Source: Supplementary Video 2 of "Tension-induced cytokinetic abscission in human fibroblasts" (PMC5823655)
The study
The authors collect mitotic human BJ fibroblasts (non-transformed, hTERT-immortalized) by shake-off, hold them in suspension in a non-adhesive dish for three hours, then plate them on different surfaces and follow the end of cell division.

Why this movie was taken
It is one of a set comparing surfaces. Here the surface is an ultra-low attachment plate coated with poly-L-lysine, a non-specific adhesive ligand, in place of the integrin ligand fibronectin used in other movies. Single panel, phase contrast in greyscale, no fluorescent marker, so nuclei and bridges are not labelled. The printed clock (read as h:min:s) runs from 00 to 9:55:00 over 86 frames, about 7 min per frame on average if evenly spaced. Time zero is taken to be the start of filming after the suspension period. Scale bar 20 µm.

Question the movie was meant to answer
How do the shape, position and division state of these cells change, if at all, over the hours on this surface?

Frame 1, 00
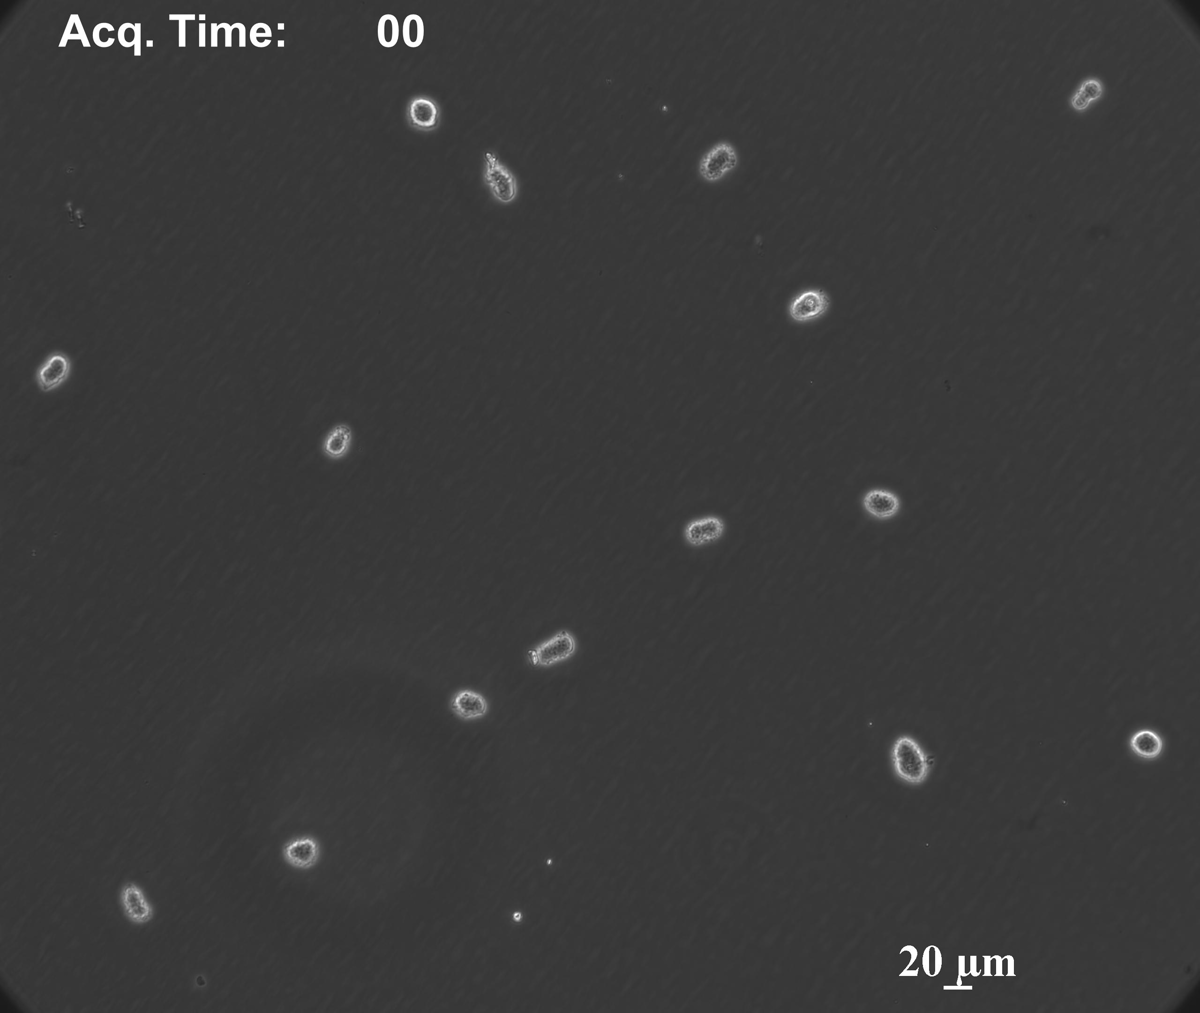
These are human fibroblasts caught late in division. Normally an actomyosin ring, directed by RhoA, pinches the cell in two after anaphase. The daughters stay joined by a thin bridge around the midbody until ESCRT-III cuts it. Without integrin contact, BJ fibroblasts in other work still ingress the furrow but do not recruit ESCRT-III (PMC5058720). After about three hours in suspension the midbody is gone and septins hold the bridge, which most cells then break by traction once they re-adhere to fibronectin (PMC6702736). Poly-L-lysine separates holding from signalling: its positive charges bind the negatively charged cell surface without being an integrin ligand. The test is whether being held down is enough for the cells to spread, pull and finish dividing.

At time zero the fifteen well-separated cells are compact and unspread. They keep bright phase rims, which mark thick, rounded bodies, and show no lamellipodia or stress-fibre-like extensions. Most are oval or oblong, about 25–35 µm long; the far-upper-right one is clearly two-lobed, and only a couple are nearly round. The oblong bodies may be bridged daughter pairs pressed together or cells whose furrow stalled or regressed; without labelled nuclei or bridges I cannot tell these apart. Two cells carry angular, highly refractile projections, more like attached particles than smooth blebs. One frame cannot show how firmly any cell is attached.

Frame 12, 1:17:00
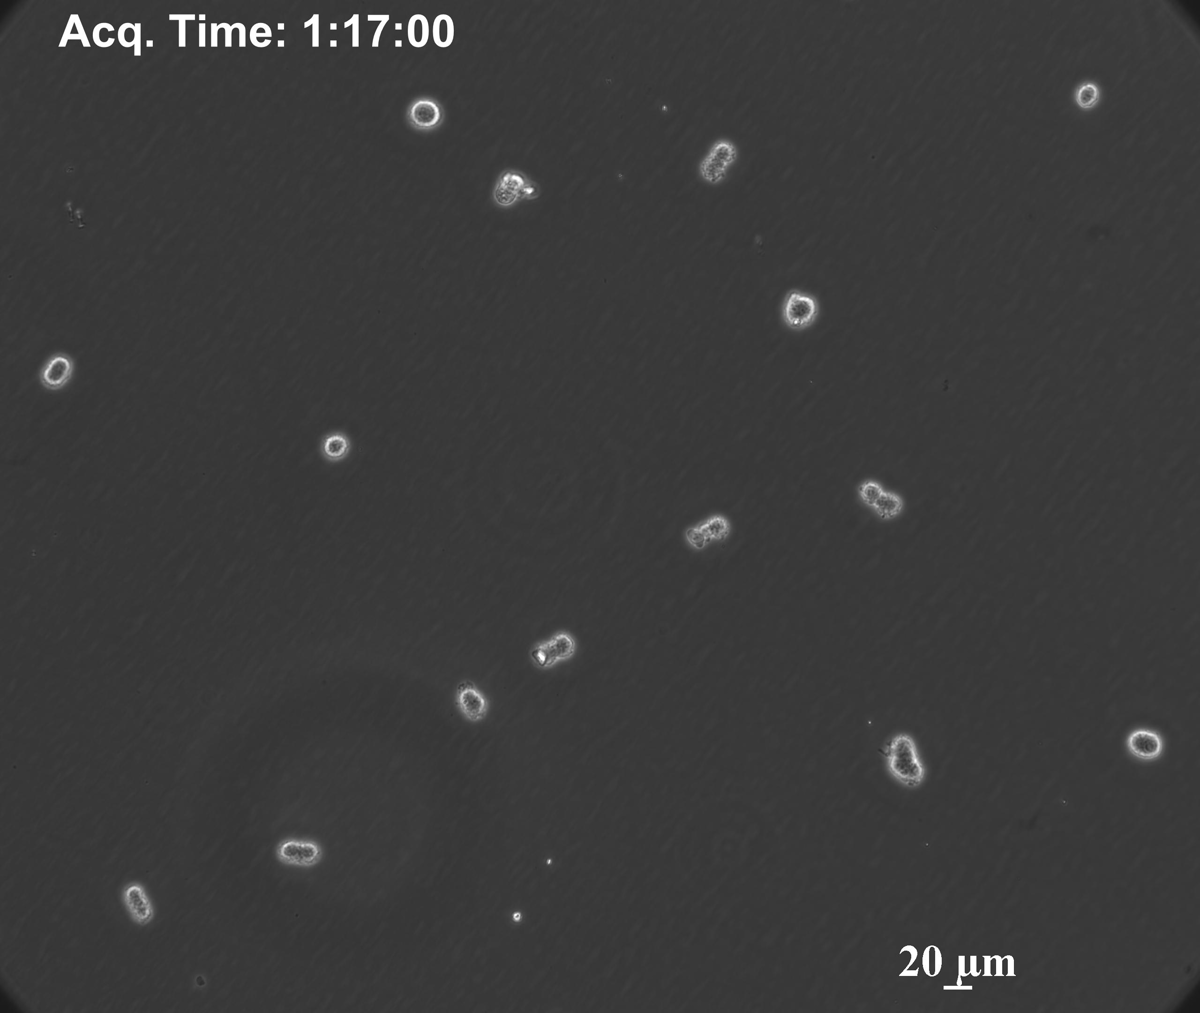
The fibroblasts remain rounded and stay in place while their cortex keeps changing shape, so the poly-L-lysine seems to tether them without supporting spreading. In 77 minutes none shifts by more than about 12 µm, under half a cell length. Their bright rims persist and no lamellipodia appear, as expected if integrin-driven Rac and Arp2/3 protrusion is not engaged.

Shape changes go both ways. The cell nearest the centre gains a clearer waist, and its neighbour goes from oval to two-lobed only at the end, after 1:03. These could be actomyosin constrictions, large blebs or paired daughters rounding against each other; no pair separates. Conversely, the far-upper-right cell keeps two lobes until 0:56, is a single oval at 1:03 and nearly round by 1:17. The round body is slightly wider than either lobe was and its rim brightens only a little, so furrow regression or relaxation of a waist fits better than a pair tipping on end, which should keep the same width. Two other oval cells round up within about 40 minutes. The upper cell's angular, refractile projection keeps its character while it changes direction, so it is probably an attached particle that reports pivoting of the cell rather than a bleb.

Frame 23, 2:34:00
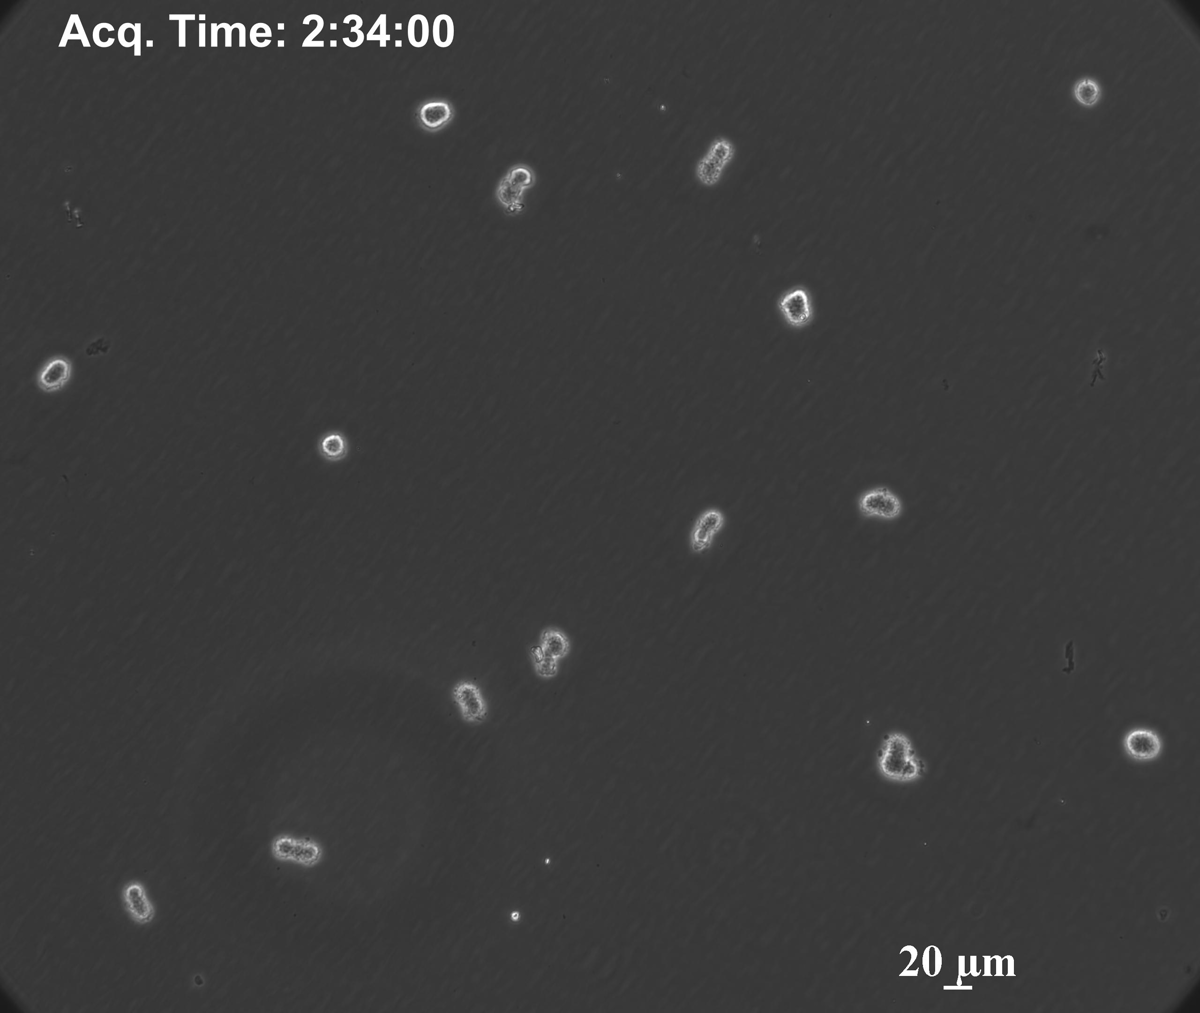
The fibroblasts keep remodelling their shape without spreading or separating, which favours a restless, contractile cortex over steady progress through division. The two-lobed neighbour of the central cell shows this best. It bulges out a further dim lobe at 1:24, is compact and irregular by 1:38–1:45, bears rounded blebs at 1:52 and is a smooth oval by 2:06, with only a shallow indentation now. The waist noted earlier was therefore transient, not a lasting step toward separation. The central cell also shortens, blebs and elongates again in a new orientation. Local actomyosin contraction and cortex–membrane detachment could drive these changes, though a daughter pair rolling could mimic some of them.

The upper cell's refractile particle stays attached and swings from one end of the body to the other between 1:38 and 2:27. A bleb would have been pulled back within minutes, so this marks the cell pivoting rather than crawling or blebbing. The top-left round cell bulges to one side from 1:38 and is oval by 2:20. Other small round cells barely change. All fifteen stay near their starting places with bright rims and no lamellipodia, so poly-L-lysine still appears to hold them without promoting spreading. Abscission itself cannot be judged here.

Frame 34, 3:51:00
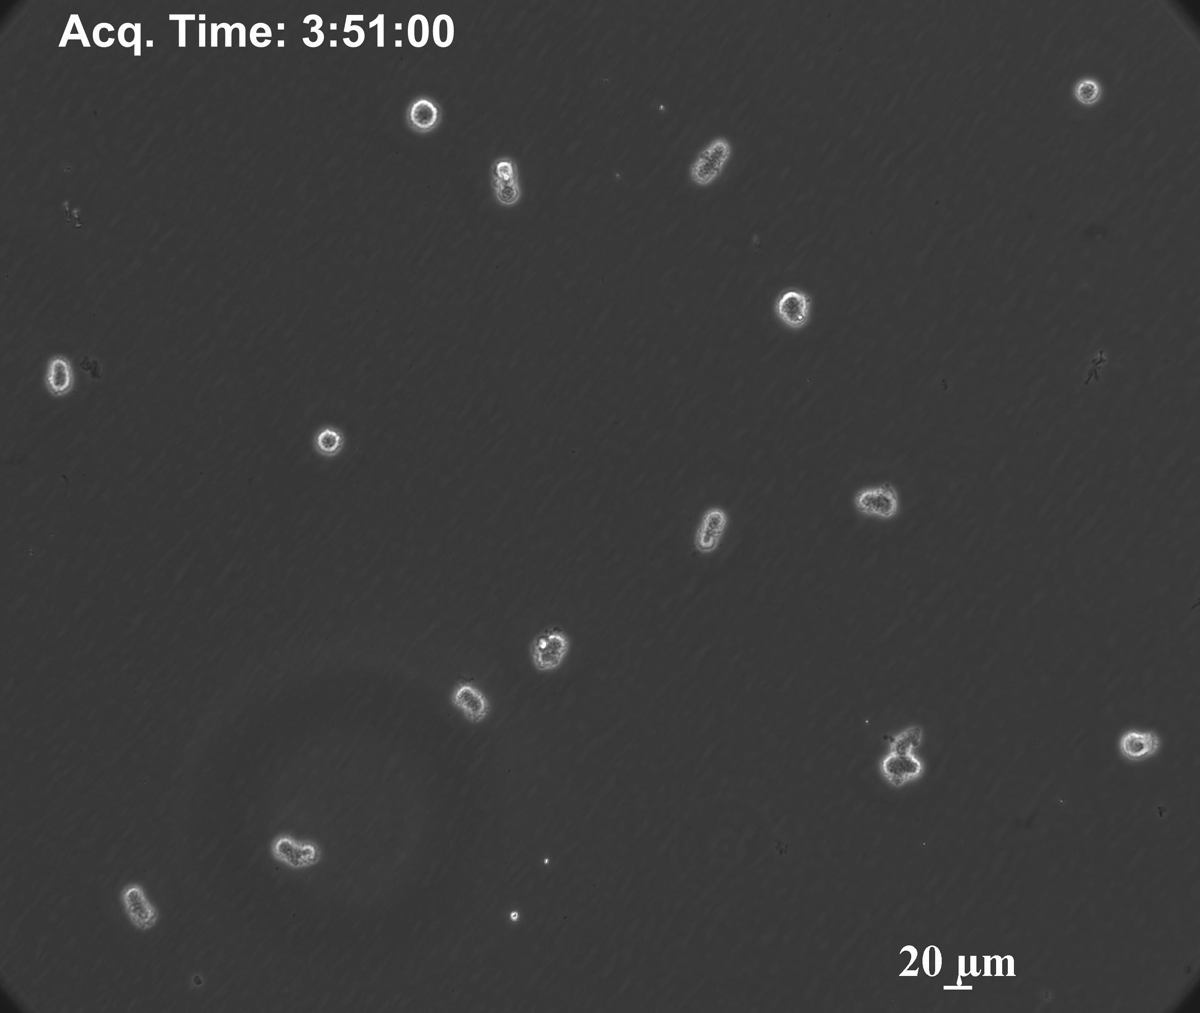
The fibroblasts still contract and reshape in place, and one now shows that some apparent rounding is probably reorientation. The lobed cell near the top collapses to a small, very bright, compact body at 3:02–3:16, partly lies out at 3:23, is compact again at 3:30 and is elongated from 3:37. Losing and regaining that much footprint twice within about 35 minutes fits a body tipping on end better than furrow regression, though strong contraction or blebbing could contribute. This suggests that poly-L-lysine holds this cell at only a small contact.

The far-right cell shows its two halves. A faint line crosses the oval at 2:48, and by 2:55–3:02 two nearly equal lobes meet at a sharp boundary, as a pressed-together daughter pair or a deep furrow would. From 3:09 one lobe is bright and the other dim, and by 3:51 a bright round core overlies a dim lobe, so the pair probably turns rather than parts. The three-lobed cell near it extends a dim, textured lobe beyond a tight neck between 3:37 and 3:51, possibly a large bleb or a daughter constricting; one appearance cannot settle which. The top-left oval rounds by 3:16–3:23 and stays round. All fifteen remain unspread, and no pair separates.

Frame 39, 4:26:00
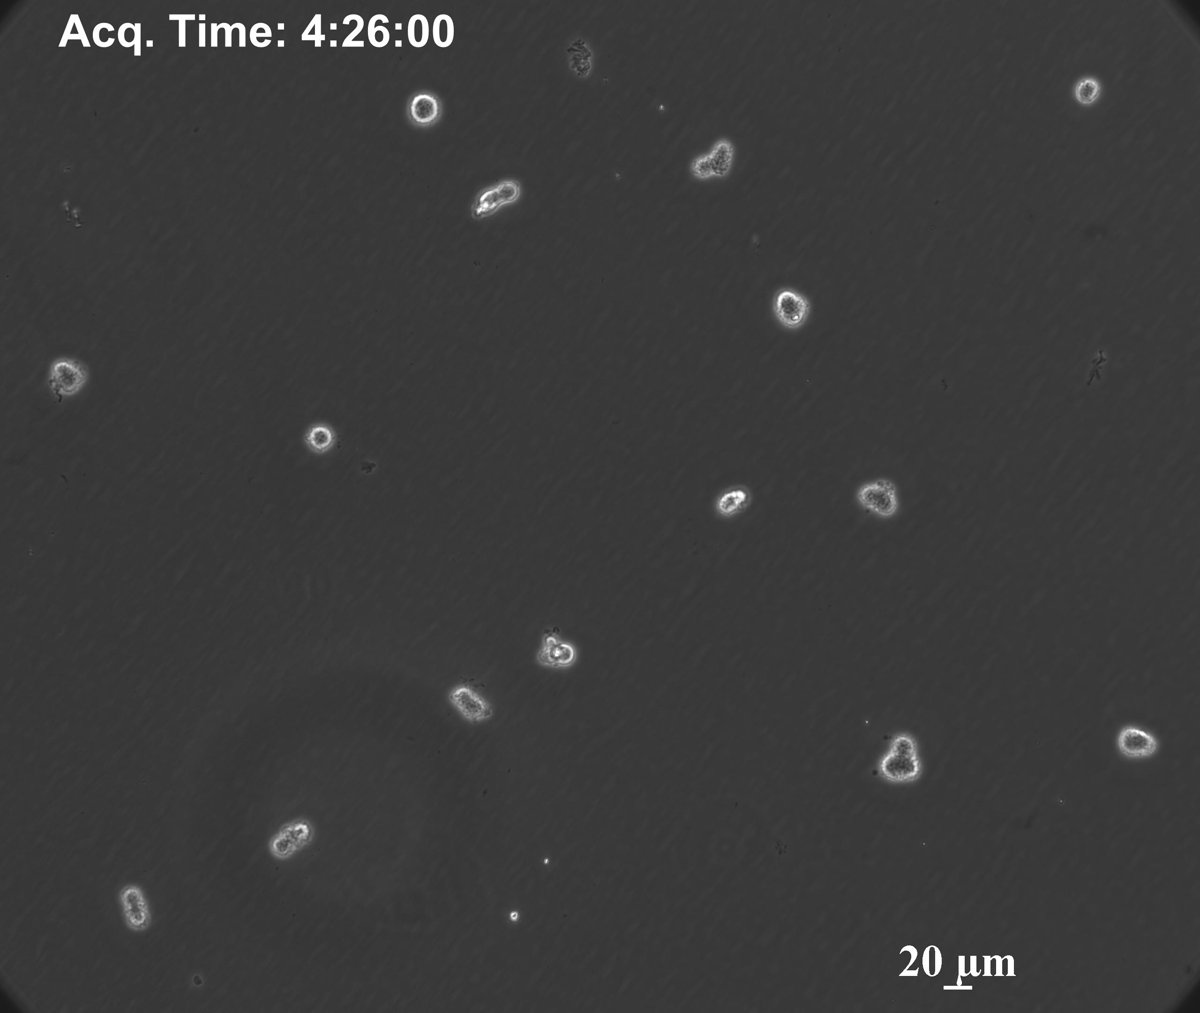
The fibroblasts stay contractile and only loosely anchored, and none makes visible progress toward separating. The central cell repeats the collapse seen earlier in the upper cell. It lies elongated until 3:58, becomes a small, very bright body at 4:05, lies out in a new orientation at 4:12, then shortens again. Its length falls by about a third while its width hardly changes, and its centre ends about 25 µm away, so it probably tipped and pivoted on a small contact rather than crawled; no leading edge appears.

The elongated cell between the centre and the lower left makes the clearest bleb so far: a smooth, round, dim sphere appears on its side at 4:05, swells by 4:12–4:19 and is partly drawn in by 4:26. Cortical pressure pushing membrane off a weak patch of cortex would produce this. The three-lobed cell argues against steady constriction of a daughter. Its dim lobe rounds up at 3:58 and shortens from 4:05, and by 4:26 a smaller, smooth lobe joins the body across a broad neck, as expected if a large bulge is pulled back, although rotation could hide a neck. The far-right cell's projection smooths away, while the upper-right oval gains a side lobe. The upper cell stretches out, but its pointed, bright end is the attached particle, so this is not spreading. The small round cells barely change.

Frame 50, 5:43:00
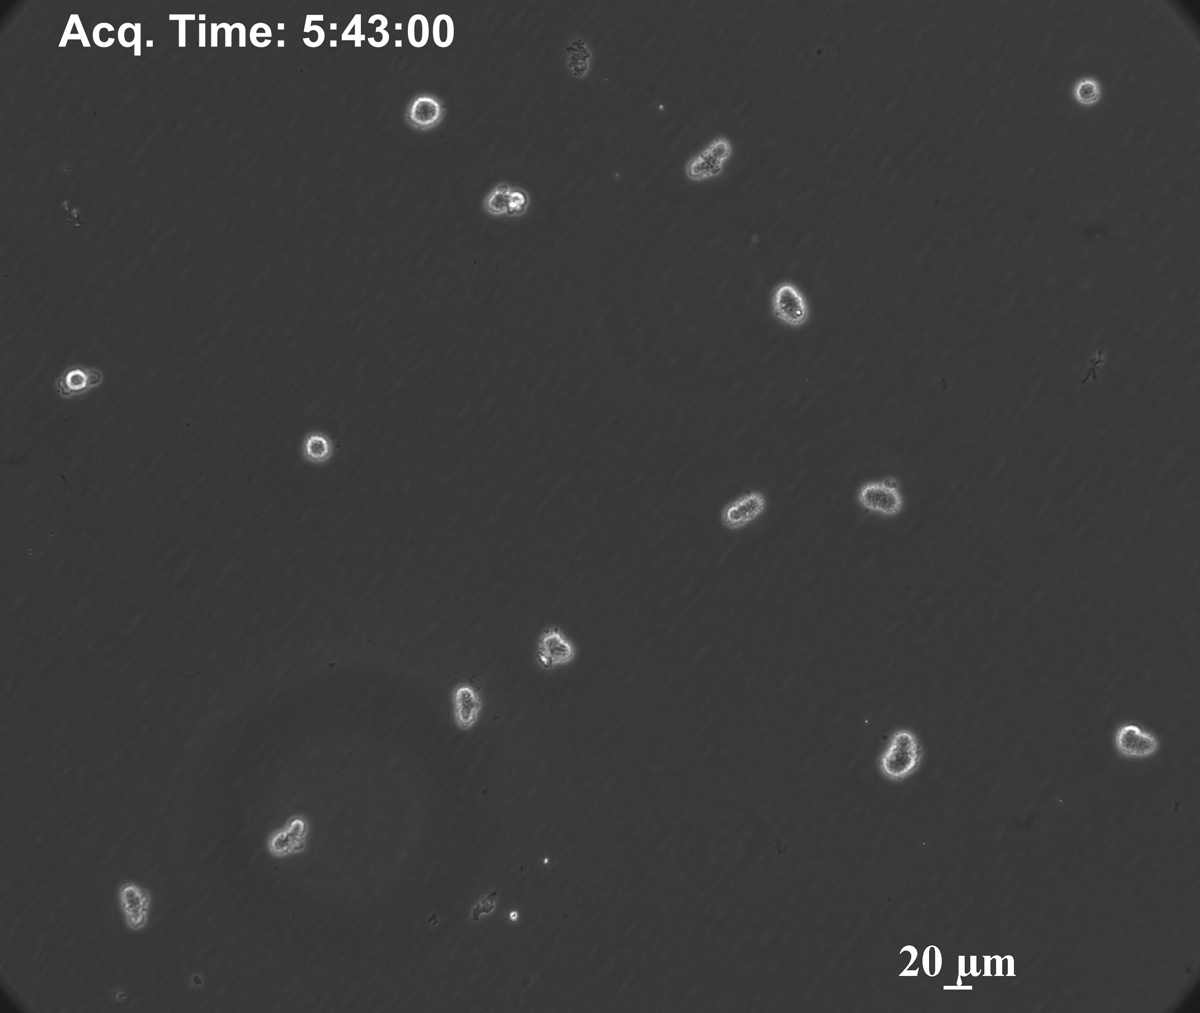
The fibroblasts keep cycling between lobed and compact shapes without spreading or separating, so cortical contractility persists nearly six hours in but does not become protrusion. The lower-left elongated cell now makes the collapse seen in two others: it is small and very bright at 4:54, two-lobed at 5:08, small again by 5:15–5:29, then waisted at 5:43. Such reversals favour tipping on a small contact, with contraction possibly adding to it. The central cell lies out again from 4:40. The upper cell bends, becomes three-lobed by 5:15, compacts, then forms two lobes.

The three-lobed cell needs a correction: its knob remains until 5:29, too long for an ordinary bleb, which usually retracts within minutes, so a sustained constriction or a pressed-together daughter is likelier. By 5:43 its neck has broadened, through relaxation or rotation. The far-left cell shrinks to a bright round core with dim lobes on opposite sides, probably blebs, though early spreading is not excluded. Small round cells barely change.

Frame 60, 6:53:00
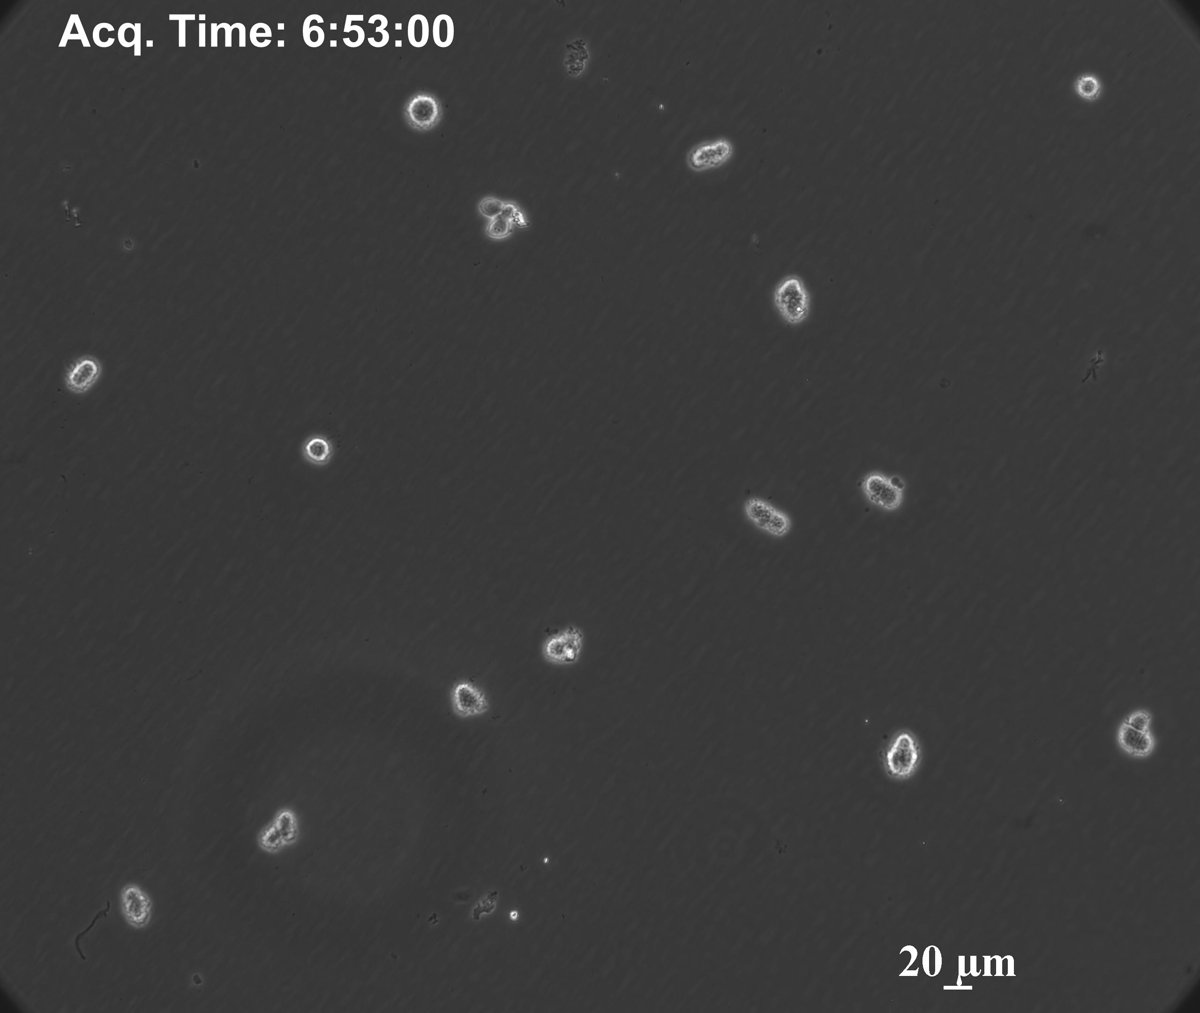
The fibroblasts remain tethered but free to turn, and they still neither spread nor separate. The central elongated cell shows this best: its long axis swings about 130° between 5:43 and 6:32 while its length stays near 40 µm, so much reorientation needs no contraction. The upper-right lobed cell shrinks to a small bright body at 5:57–6:04 and again at 6:32, lying out between and afterwards, which fits repeated tipping.

The far-left cell keeps a bright round core with irregular dim side lobes until about 6:11–6:18 and is a smooth oval from 6:32, so early spreading now looks unlikely; lobes lasting half an hour are longer-lived than single blebs, so repeated blebbing fits better. The lower far-right cell goes from heart-shaped to two unequal lobes with a sharp line between them from 6:46. It showed a similar line near 3:00, which favours a pressed-together pair or deep furrow turning back into view. The lower-left waisted cell loses its cleft by 6:04 and regains it. The central cell's oval neighbour carries a small, dim to phase-dark knob throughout these 70 minutes, so this is probably not an ordinary bleb but a persistent bulge, vesicle or attached fragment. The large lower-right cell, three-lobed before, is now a smooth oval. Round cells stay unchanged.

